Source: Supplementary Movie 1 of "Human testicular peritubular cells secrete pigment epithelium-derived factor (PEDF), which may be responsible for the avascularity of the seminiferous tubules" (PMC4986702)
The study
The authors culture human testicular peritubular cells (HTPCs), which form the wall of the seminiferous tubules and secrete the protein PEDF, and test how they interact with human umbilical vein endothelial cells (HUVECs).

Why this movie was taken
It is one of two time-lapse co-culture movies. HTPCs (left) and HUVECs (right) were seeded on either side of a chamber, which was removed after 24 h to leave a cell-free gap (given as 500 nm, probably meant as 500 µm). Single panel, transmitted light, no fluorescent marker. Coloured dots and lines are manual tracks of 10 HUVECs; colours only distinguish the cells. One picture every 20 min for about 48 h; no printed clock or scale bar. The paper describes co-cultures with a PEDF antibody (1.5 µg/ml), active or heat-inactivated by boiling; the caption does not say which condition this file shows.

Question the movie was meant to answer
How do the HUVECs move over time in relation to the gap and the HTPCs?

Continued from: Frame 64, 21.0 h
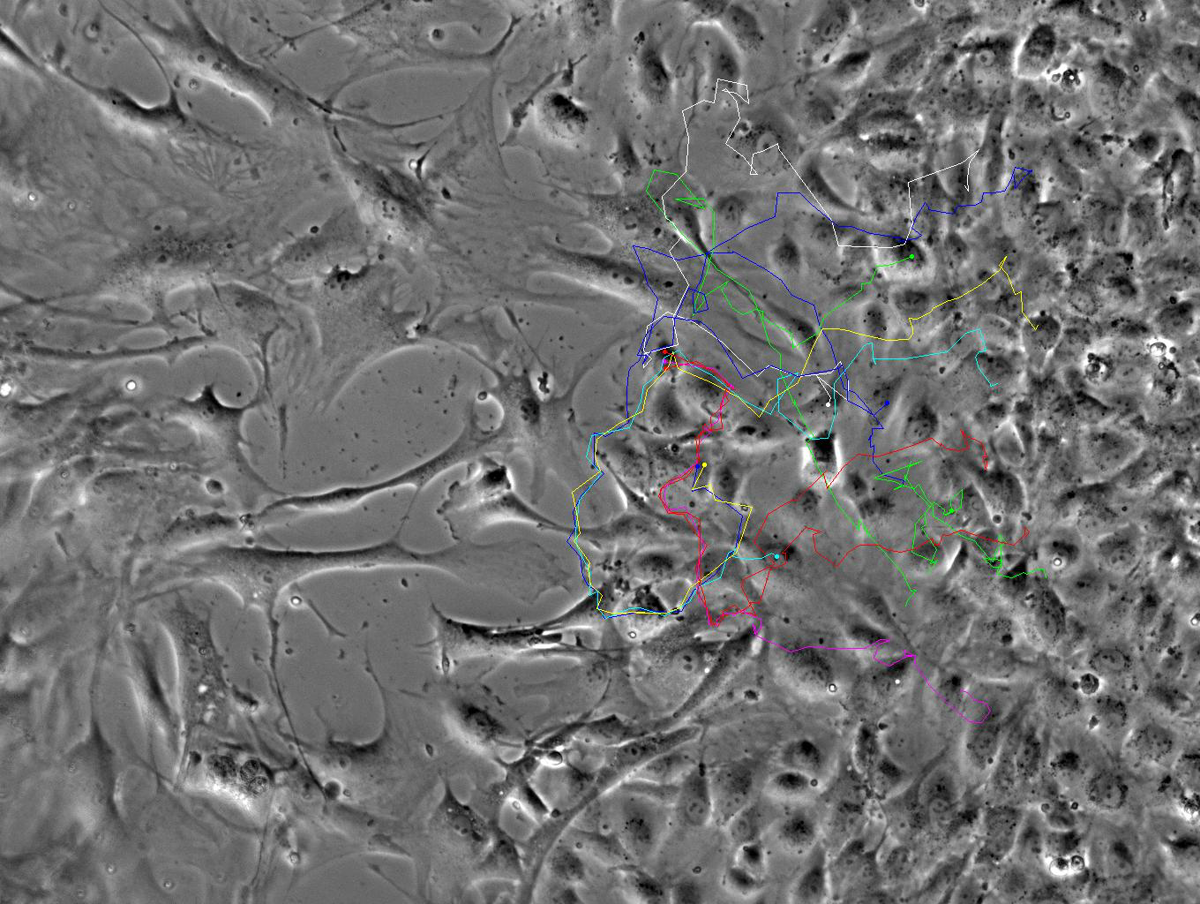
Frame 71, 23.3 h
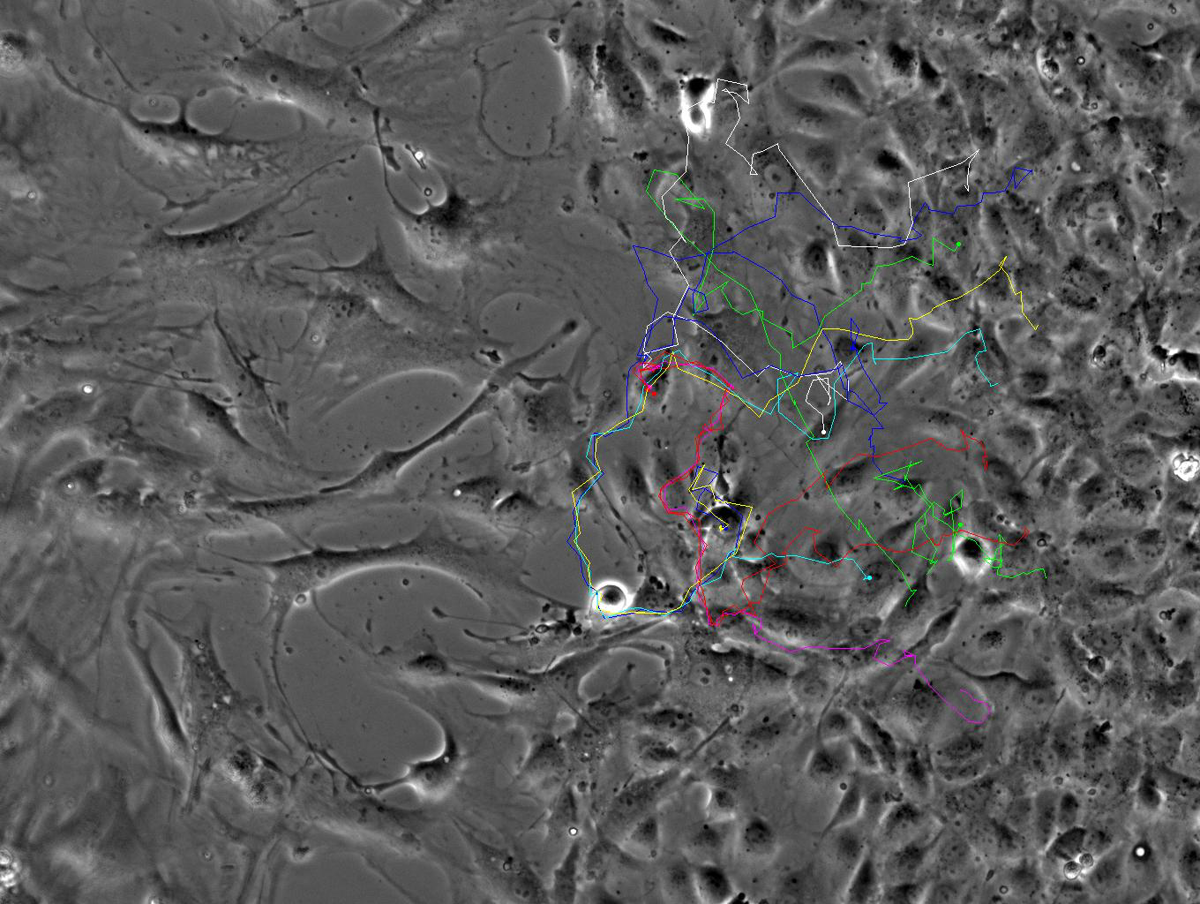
The HUVEC sheet as a whole now begins to drift away from the HTPCs, while the HTPCs keep reshaping their arms at the boundary. Rows well behind the boundary, still until now, move inward at about 5 µm/h if the original gap was 500 µm, whereas cells beside the boundary show little common motion. Because the rear rows lead, the reversal is not simply a push that starts at the contact line; repulsion passed through cell–cell junctions, or cells being drawn into room behind them, could both contribute. One track from the former foremost HUVEC moves deeper into the sheet, and its other two retreat more modestly onto a cell that looks contracted from 22.7 h. The pair that returned to the boundary lingers there, so individual cells still differ.

The end of one HTPC arm in the large pocket is broad until about 23.0 h, then a slender process reaches toward the HUVECs at 23.3 h, probably as lateral adhesions release and tension straightens the rest. The upper part of the pocket shrinks, but substrate stays open below, and a small pocket has opened at the upper boundary.

Boundary cells round briefly at 21.3–21.7 h and at 22.0 h, then lose their brightness. A spindly boundary cell and a tracked HUVEC deeper in the sheet are newly rounded at 23.3 h. Mitotic entry is likely for some, but no daughters are resolved.

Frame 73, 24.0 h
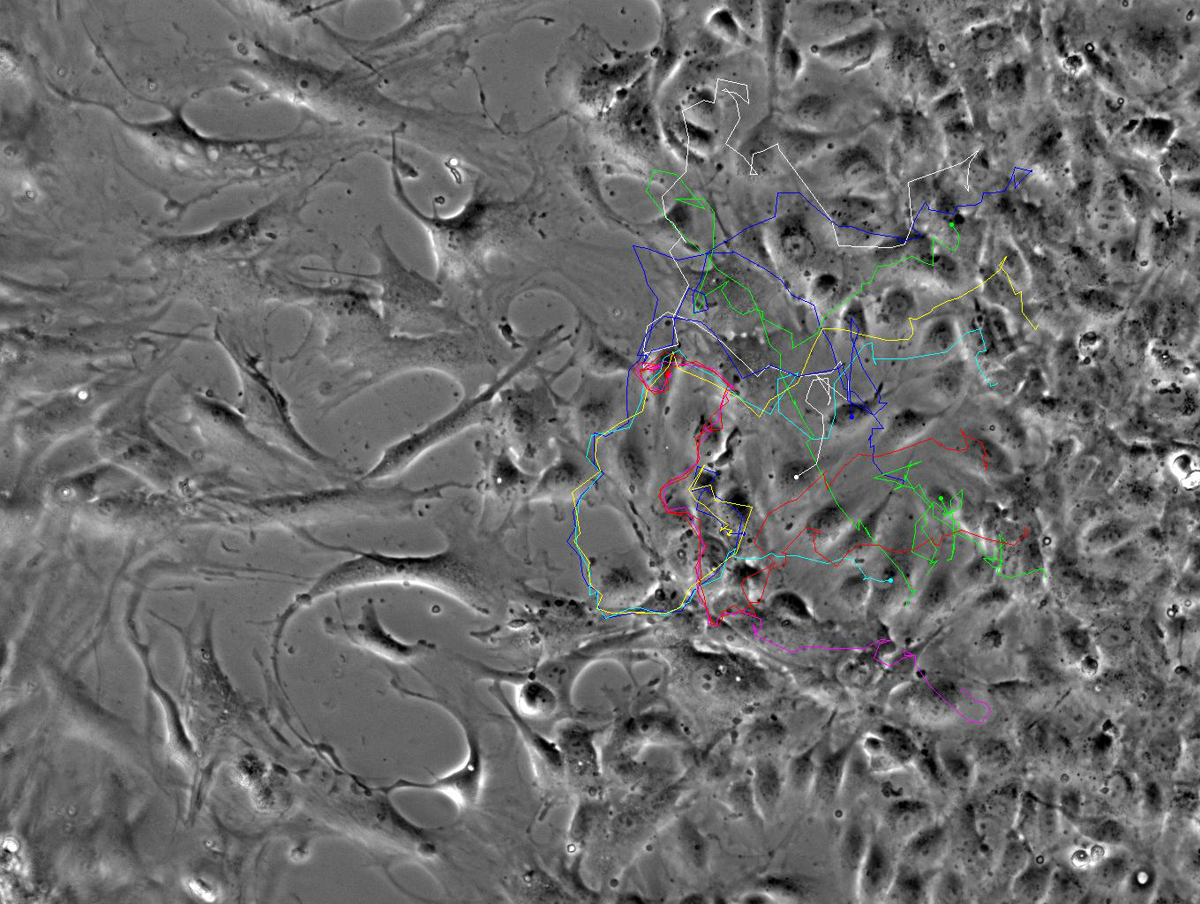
The boundary stays in turnover rather than advancing: rounded cells respread, and one elongated cell moves into the remaining free space. The rounded HUVEC deeper in the sheet has lost its brightness by 23.7 h, while the rounded boundary cell flattens on one side by 23.7 h and is no longer bright by 24.0 h. Both have probably rebuilt their adhesions, but without resolved daughters, division and transient contraction remain possible. Another boundary cell, beside the small lower pocket, is newly rounded at 24.0 h.

An elongated cell, probably an HTPC, pulls away from the boundary arms and lies alone in the large pocket by 24.0 h. The arched HTPC above loses most of its rear extension toward the HTPC side, probably as rear adhesions release under tension. The arm near the HUVECs broadens and frays again, so its slender tip was short-lived.

Tracked HUVECs move in differing directions: one deeper into the sheet, another partly back toward the boundary, and the boundary pair still lingering. Behind them, the rows of the sheet still have a net motion away from the HTPCs, so the scatter of single cells hides a shared inward drift.

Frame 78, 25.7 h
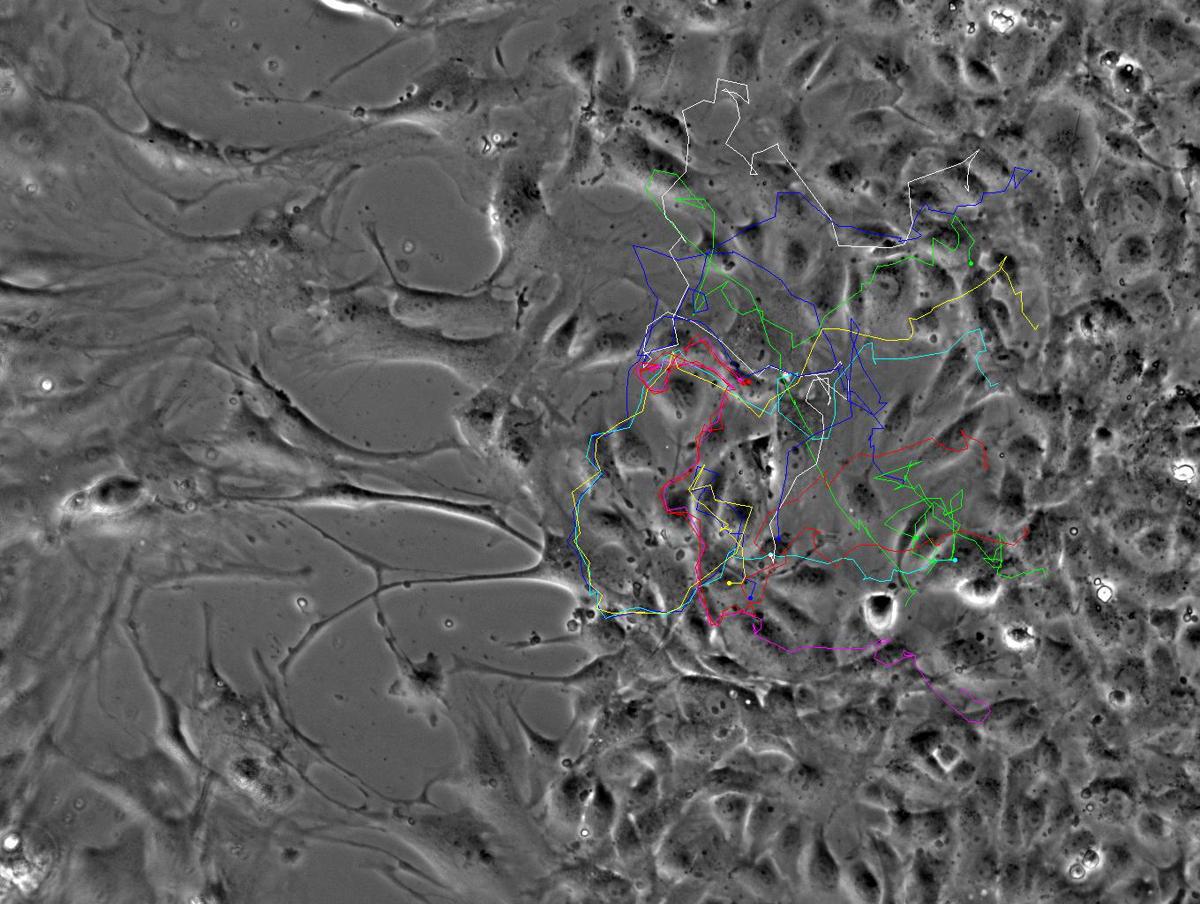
The HTPC bridges prove temporary: wide arms collapse into thin strands, reopening substrate up to the HUVEC boundary. The elongated cell alone in the large pocket is back against the HTPC arms by 24.7 h. By 25.0 h the arched HTPC there has given way to branched processes, drawn to narrow anchors on the boundary by 25.7 h. Probably intermediate adhesions detach while actomyosin tension tightens the rest. The diagonal arm above is also lost. Farther back, an HTPC contracts and stays phase-bright from about 25.0 h.

The HUVEC side seals its own small lower pocket by 25.3 h, so local filling continues although the sheet as a whole keeps drifting away from the HTPCs, at about 4–5 µm/h in its rear rows if the gap was 500 µm. The pair lingering at the boundary now joins this, moving into the sheet after 25.0 h, and another tracked cell goes deeper, but two inner cells move toward the lower boundary. Single cells therefore still wander within a sheet that is moving back.

The boundary cell rounded at 24.0 h becomes a spindle by 24.7 h without visible daughters, favouring transient contraction. A HUVEC behind the front is fully rounded at 25.7 h, possibly entering mitosis.

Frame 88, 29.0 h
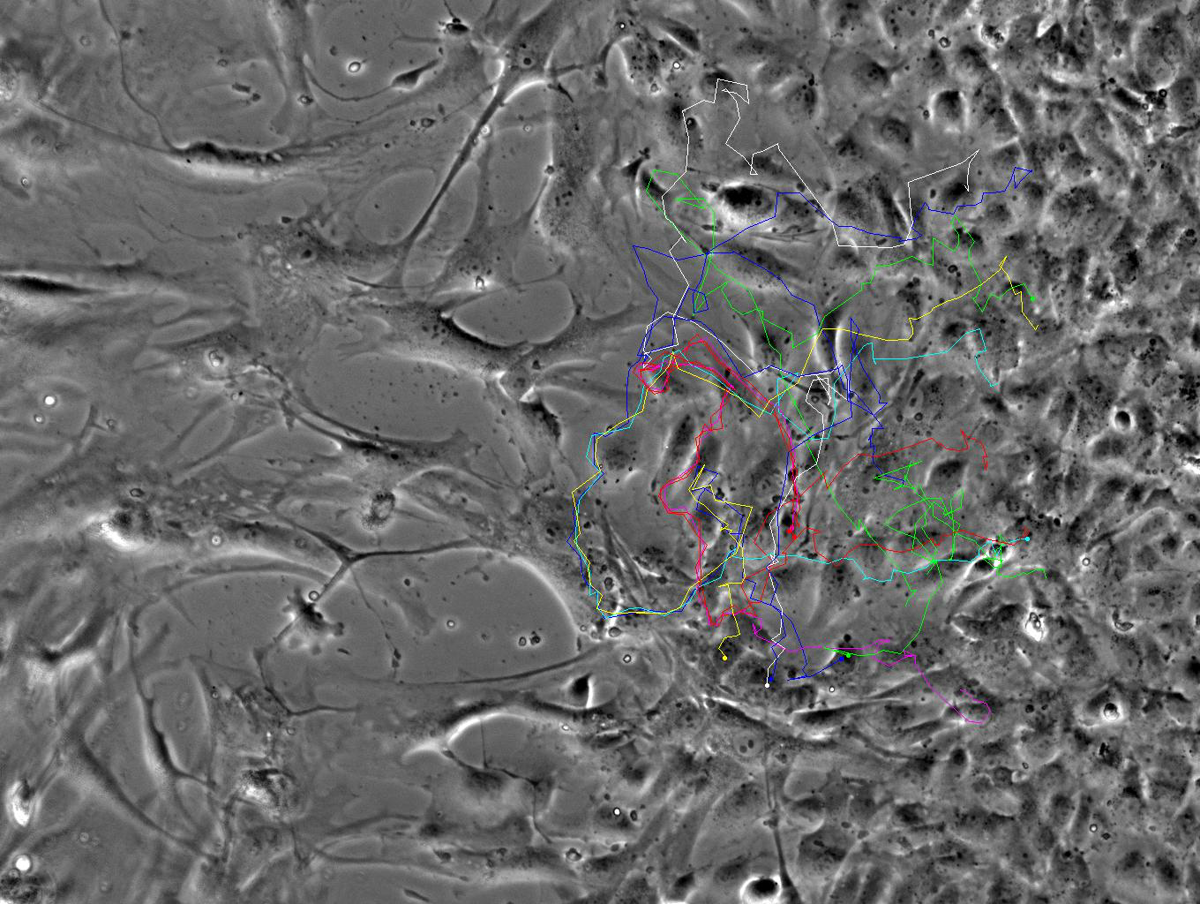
The HTPC bridges across the large pocket shrink to a few rim strands, yet the HUVECs do not use the exposed substrate; their sheet keeps moving the other way. By 26.3 h the strand through the middle of the pocket has swung up to its upper edge, where it stays anchored to 29.0 h, while another thin strand lies along the lower edge from about 27 h. Between them a smooth, concave HUVEC-side edge persists. The HTPC that had sent one arm across shortens and is rounded by about 27 h, then flattens by 29.0 h; the cell alone in the pocket contracts, stretches along the HTPC-side strands at 27.7 h, contracts again and is spiky by 29.0 h. Reversible adhesion release under actomyosin tension is probable. Higher up, contracted spindle cells give way to a long branched HTPC bridging another pocket by 28.3 h.

The rear rows of the HUVEC sheet drift away from the HTPCs at about 7 µm/h, taking the gap as 500 µm. Several tracked cells meanwhile move parallel to the front and converge near a band of elongated cells at the lower boundary, and two go deeper. Guidance by neighbours thus adds to a general withdrawal, which would also explain the unused space; neither implicates PEDF.

The HUVEC rounded at 25.7 h has flattened by 26.3 h, and another, rounded at 28.3 h, by 29.0 h; division is likely, but no daughters are resolved. A neighbouring irregular body stays phase-bright throughout, so it is more probably dying or detaching.

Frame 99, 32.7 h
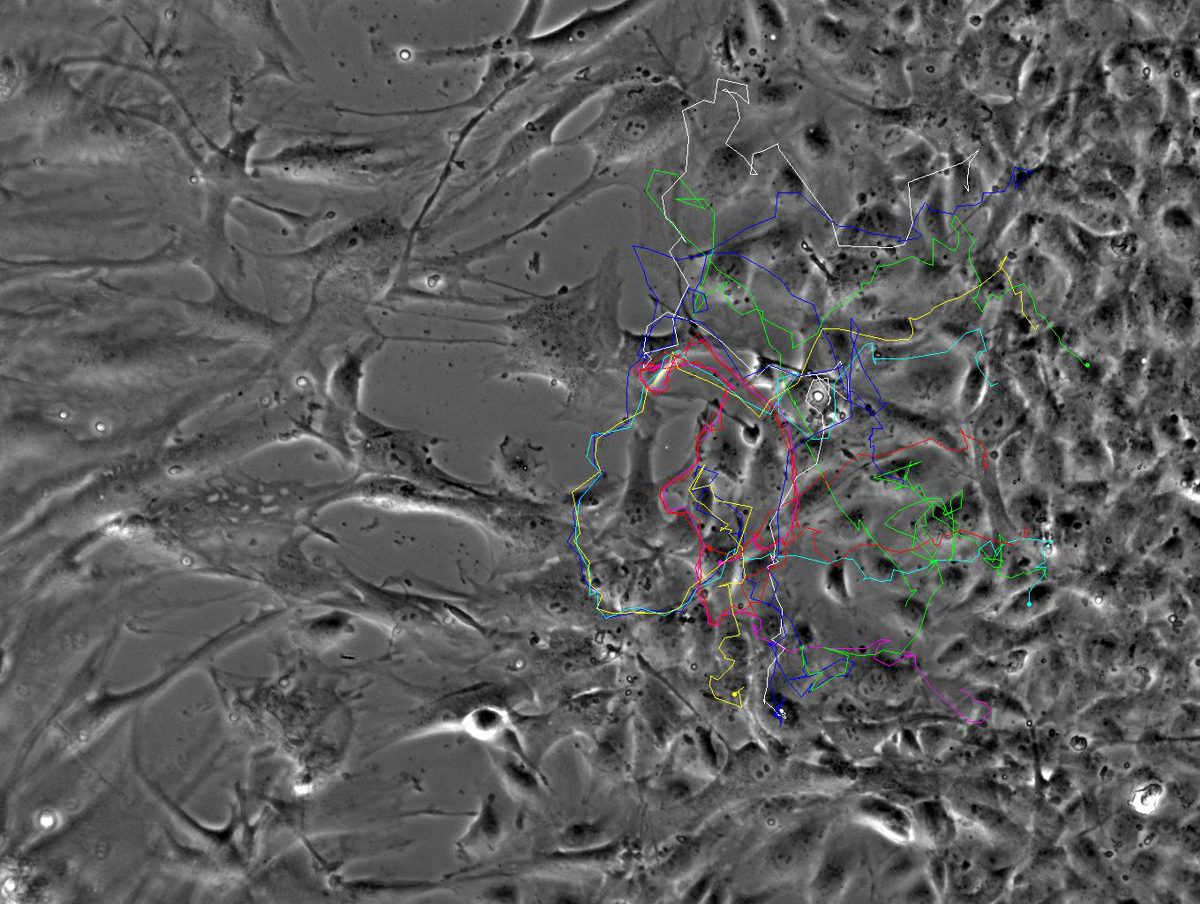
The HTPCs redistribute across the gap, closing much of the lower large pocket while reopening substrate above it; the HUVEC sheet keeps drifting away from them. From about 30.7 h, long HTPCs extend across the lower pocket and shrink it by 32.7 h. Above, their network gives way, leaving by 32.0 h a broad space reaching the HUVEC boundary, probably as adhesions release under actomyosin tension. A broad fan-shaped cell of uncertain type partly refills it by 32.7 h, with thin strands behind, possibly retraction fibres.

The rear rows of the HUVEC sheet move inward at about 7 µm/h, taking the gap as 500 µm, but tracked cells diverge within it: one group returns toward the HTPC boundary, two cells move deeper or along the sheet, and the lower group largely lingers. Cells can thus move against the drift and come back to the HTPCs, so whatever moves the sheet does not bar individual contact, and PEDF is not implicated.

A boundary cell rounds at 30.3 h and another in the pocket at 31.3 h; both soon lose their brightness, so mitosis or transient contraction is possible. Inside the sheet, a granular bright cluster grows from about 31 h, probably a dying cell or gathered debris.

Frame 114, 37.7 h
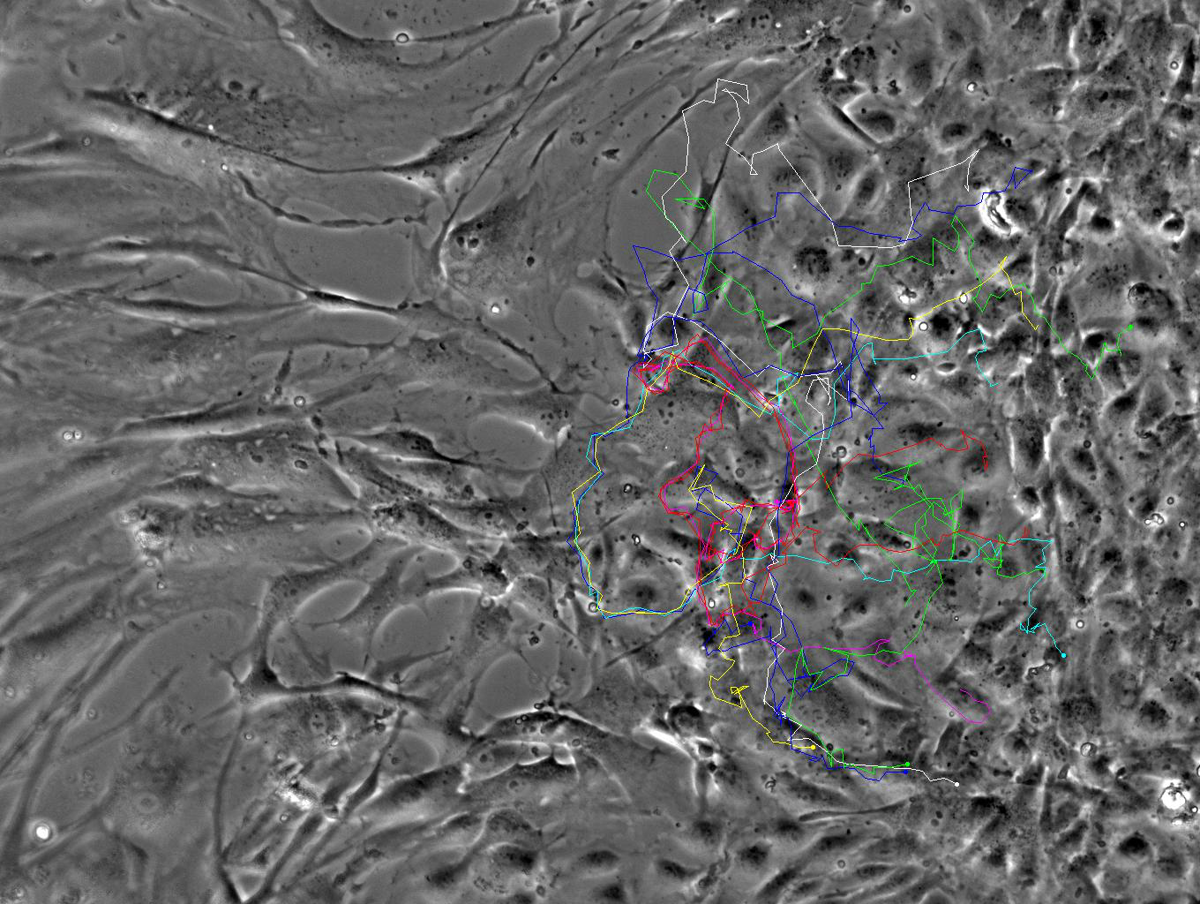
The HTPCs now close most of the central opening and line up into bundles that run across the former gap, while the HUVEC sheet renews itself by division and keeps drifting away. The fan-shaped cell pulls in its trailing side by 34.3 h but stays spread at the HUVEC boundary, so the pocket behind it widens; HTPC processes subdivide that pocket by 36.0 h, and broad, flat cells cover most of it by 37.7 h. The HUVEC-side edge shifts little meanwhile, so the HTPC side probably does most of the filling. Long parallel HTPC processes gather near the upper boundary, probably by mutual contact guidance, while pockets remain open lower down.

Division is well supported: paired bright bodies in the upper sheet and at the lower boundary at 33.3 h soon flatten. Deeper in the sheet, a large cell rounds from 36.0 h, shows a dark bar like a metaphase plate at 36.7–37.0 h, and gives way to adjacent bodies by 37.3–37.7 h, probably daughters.

The rear rows move away from the HTPCs at about 6 µm/h, taking the gap as 500 µm. The lower tracked group moves along the boundary and back into the sheet, while inner cells loop locally, so single paths vary around a common inward drift. The granular cluster disperses, favouring debris or a dead cell's remains.

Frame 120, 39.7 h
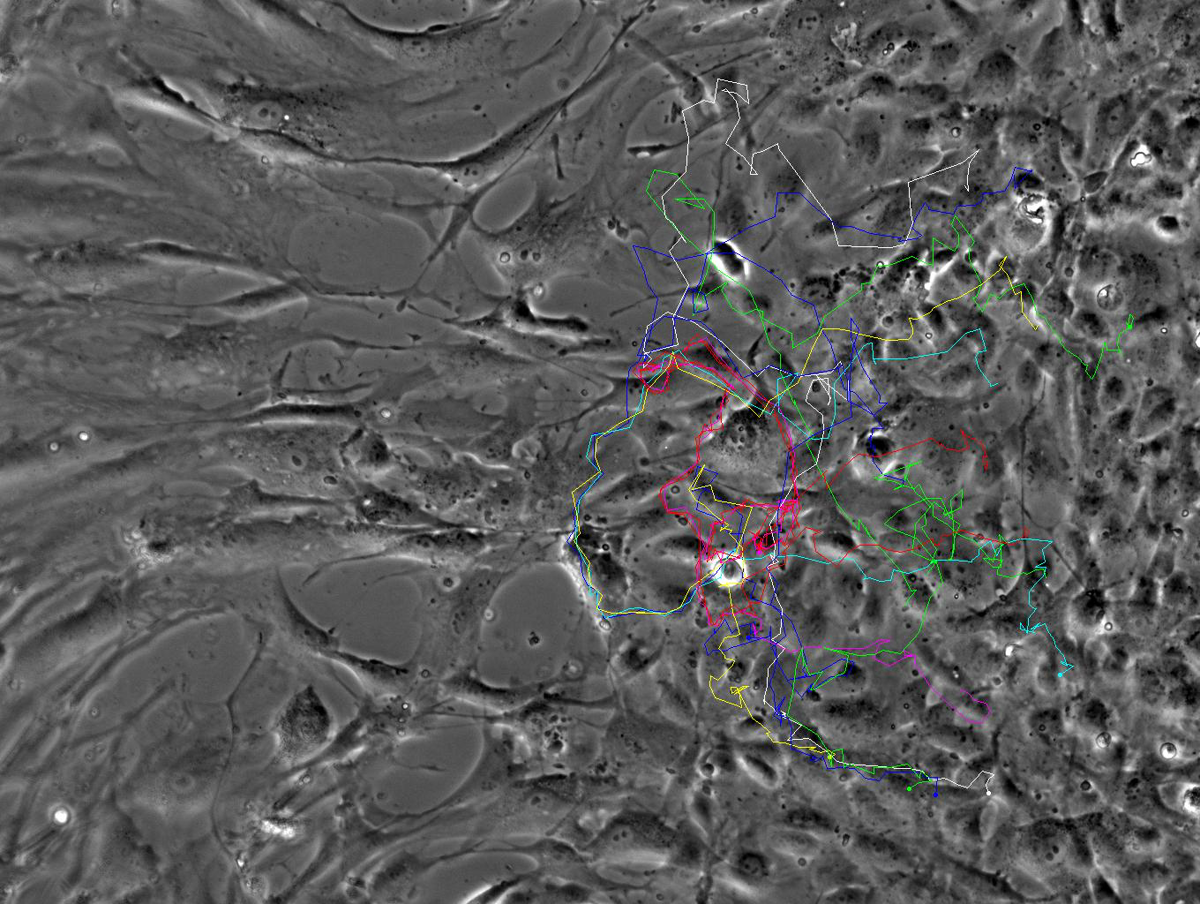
The HTPC covering proves temporary again: retracting processes reopen lower substrate as smooth, rounded pockets, while the HUVECs rearrange locally without entering it as a sheet. By 38.3 h the fine branches across the lower opening give way to two neighbouring pockets, and a third opens below by 38.7 h. Their concave rims suggest actomyosin tension between the remaining adhesions. Small openings also return near the upper boundary. Farther back, an HTPC contracts by 38.0 h and is elongated again by 38.7–39.0 h, too briefly and without visible daughters to suggest division.

Several HUVECs round up. One near the upper sheet is rounded at 38.7–39.0 h and flat by 39.3 h; another, nearer the boundary, stays rounded from 38.7 to 39.7 h. Mitosis is likely, but daughters are unresolved. The persistent irregular bright body looks vacuolated, favouring degeneration.

The lower tracked group drifts deeper into the sheet while the other tracked cells shift little, and the rows behind keep moving away from the HTPCs. Exposed substrate alone therefore does not restart HUVEC advance; PEDF remains untested here.

